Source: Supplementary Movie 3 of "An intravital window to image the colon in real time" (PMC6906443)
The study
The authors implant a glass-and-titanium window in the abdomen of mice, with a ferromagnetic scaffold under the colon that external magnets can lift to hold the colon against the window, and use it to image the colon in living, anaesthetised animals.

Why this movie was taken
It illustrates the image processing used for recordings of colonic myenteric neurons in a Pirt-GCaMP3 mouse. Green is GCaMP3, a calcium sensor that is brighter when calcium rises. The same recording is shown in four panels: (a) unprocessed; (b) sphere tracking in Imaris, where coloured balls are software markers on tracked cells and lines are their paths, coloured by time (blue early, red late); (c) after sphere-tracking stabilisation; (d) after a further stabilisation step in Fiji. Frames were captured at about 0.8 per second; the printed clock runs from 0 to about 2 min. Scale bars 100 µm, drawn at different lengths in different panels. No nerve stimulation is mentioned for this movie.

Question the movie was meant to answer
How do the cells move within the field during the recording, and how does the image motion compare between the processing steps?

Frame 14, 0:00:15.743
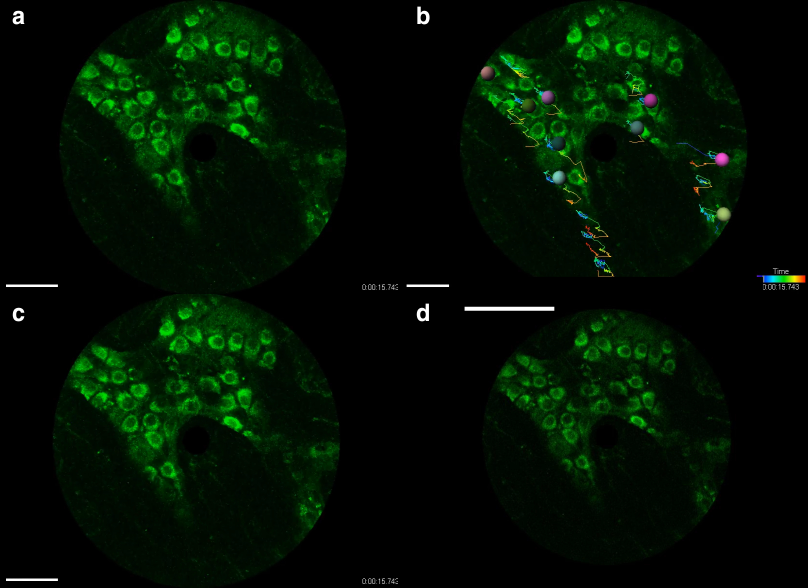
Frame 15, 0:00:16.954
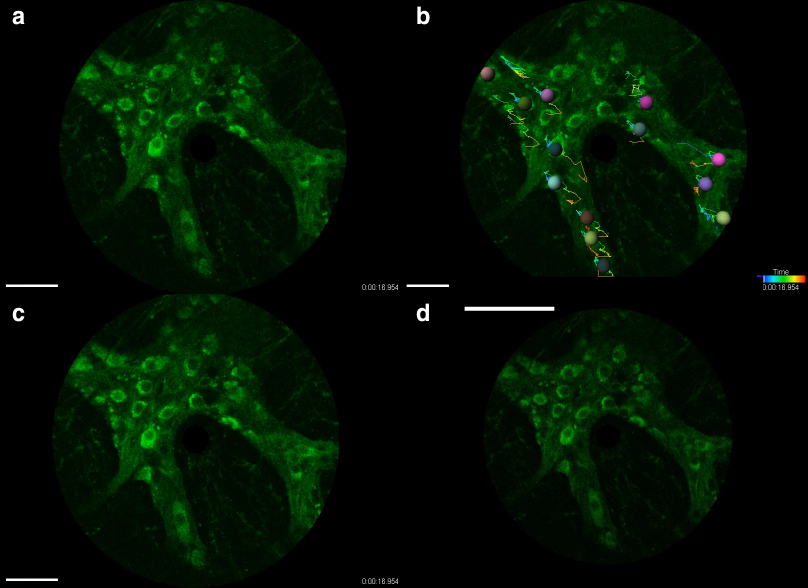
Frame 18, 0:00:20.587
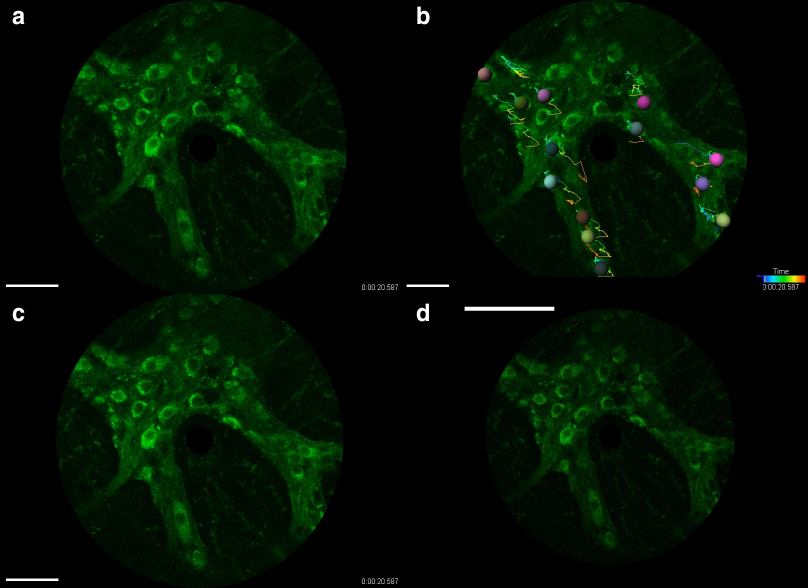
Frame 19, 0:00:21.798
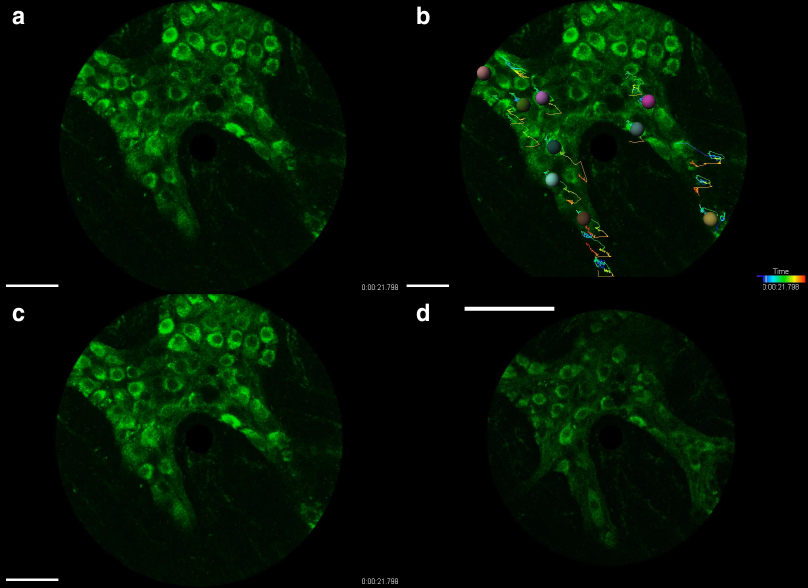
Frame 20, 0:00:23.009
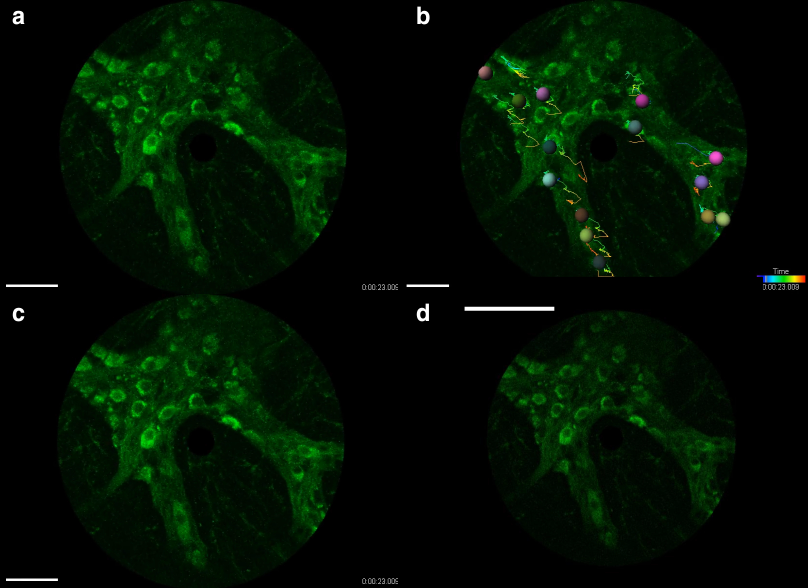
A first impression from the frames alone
Brief depth excursions act as snapshots of a hidden neuron layer whose few very bright cells differ between glimpses. Frames: full excursions at frames 14 and 19 show fairly even rings. The Fiji panel at frame 40 shows about three neurons much brighter than neighbours at a similar level. Near frame 73 and at frame 84 it shows one very bright cell elsewhere. Inference: a sparse, changing set of neurons may be active just outside the recorded plane, so in-plane counts would underestimate activity. Frame 40 follows the visible pair's burst by roughly 12 s, so a wider recruited group is possible, but each glimpse is a single frame.

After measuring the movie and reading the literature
Off-plane glimpse catches two brightened gut neurons
When the colon briefly shifts under the microscope, single frames show another level of a nerve ganglion, and in one of them two clearly paired nerve cells are more than twice as bright as when the same level was seen about half a minute earlier, though one frame cannot show a rise or a fall.

A thin optical plane sees only part of a ganglion. In this movie the tissue sometimes shifts for a single frame and another level appears. The first reader proposed that these glimpses show a changing set of active neurons. What stands is narrower: two cells, in one frame.

First, what cannot be tested or went against the claim. There is no depth marker and no second calcium movie, and frame 40 alone cannot show a rise or decay. Only one of two same-cut pairs shows a change. Counting every matched blob, as many rise x1.9 in a depth-changed control (5 of 57) as in the key comparison (4 of 52), and two left-edge blobs dim at frame 40.

The glimpses are real: frames 14 and 19 in panels a and c, and 14, 40, 73 and 84 in panel d. Panel d shares pixel noise with panel a at many ticks but not at frame 40, so that glimpse's time is approximate and "12 s after the burst" is loose.

Frames 14 and 40 cut nearly the same level. Among cells well seen at 14, 3 of 29 blobs at least nearly double: two clear somata on the right (x2.51 and x2.05) and a place beside the dark spot. The same test gives 0 of 29 for frames 14 to 19 and 0 of 23 for 73 to 84. Nine other well-seen blobs around the two somata stay at x0.86-1.08. At frame 19 both were near baseline, on weaker matches. Raised calcium in these two is the best reading (about 80%, inferred). The usual plane shows no burst there. The third place has no visible soma at frame 14, so depth is not excluded, although a similar cell is bright in a partial excursion at frame 68.

At 73 and 84 the very bright cell is one cell at one brightness, already among the brighter at 14 and 19: more likely stable sensor content or a better cut. Recruitment by the visible pair's burst is untested.

The paper averages single-frame breathing spikes with neighbouring frames. Figs 1 and 4 and the supplements I could open show no second-plane comparison. Sparse myenteric firing, and a ganglion on another focal plane, are known ex vivo (PMC4639702); z-motion as a confound is known in brain (PMC7318612). What is left as new is reading a discarded frame in a living colon. The deciding test is to recover all raw excursion frames, sort them by depth and follow R1 and R2.

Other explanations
1) Fixed sensor content plus a slightly different cut: about 15% for R1 and R2 (flat local blobs and shape r 0.94-0.97 argue against; the dim-blob control shows depth can do this elsewhere). About 65% for the top-left cell at 73/84. 2) Third cell hidden by depth or by the central obstruction at frame 14: about 45%, not excluded. 3) Display gain or saturation: median ratio 1.01, and clipping lowers R2; under 3%. 4) Panel d frame from another recording: same cell mosaic, and panel d matches panel a's noise elsewhere, but frame 40 has no panel-a twin; about 5%, mainly a timing problem. 5) Activation by the displacement itself: not separable in one frame; about 10%; baseline at 14 and 19 argues only against a fixed response.

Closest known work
Nearest, opened in part: PMC4639702, GCaMP3 in intact isolated mouse colon; some myenteric cells fire while others stay quiet, and a large focal depth catches a ganglion on another focal plane. Same: sparse activity, value of other planes. Differs: ex vivo, motor complexes, motion corrected rather than used. PMC7318612 (opened in part): z-shifts of a few microns change apparent fluorescence in brain two-photon imaging and are corrected from a reference volume; same confound, opposite use, synapses. PMC9948619 (opened in part): 3-D structure of enteric ganglia, no activity. PMC6906443 (source, opened). PMC11937701 and PMC8365335: search results only. Left as new: one readable off-plane brightening of two neurons in a frame of the kind the pipeline averages away, in a living colon. Eight... searches were not exhaustive, so absence in print is not shown.

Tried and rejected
Changing set at 73/84: same cell, same brightness (0 of 23 well-seen blobs rise). Counting all matched blobs: no excess over the depth-changed control (4 of 52 vs 5 of 57). Exact time of the frame-40 glimpse: no shared raw frame with panel a; late noise matching failed because the fixed-scale match degraded. Burst at the right cluster in the usual plane near frame 40: none. Frame 68 as a burst in the cell right of the spot: its peak (197) is about its level at 14 and 19 (184, 190). Movie 5: not available. Cannot be run: depth reference, onset and decay, all raw excursion frames.

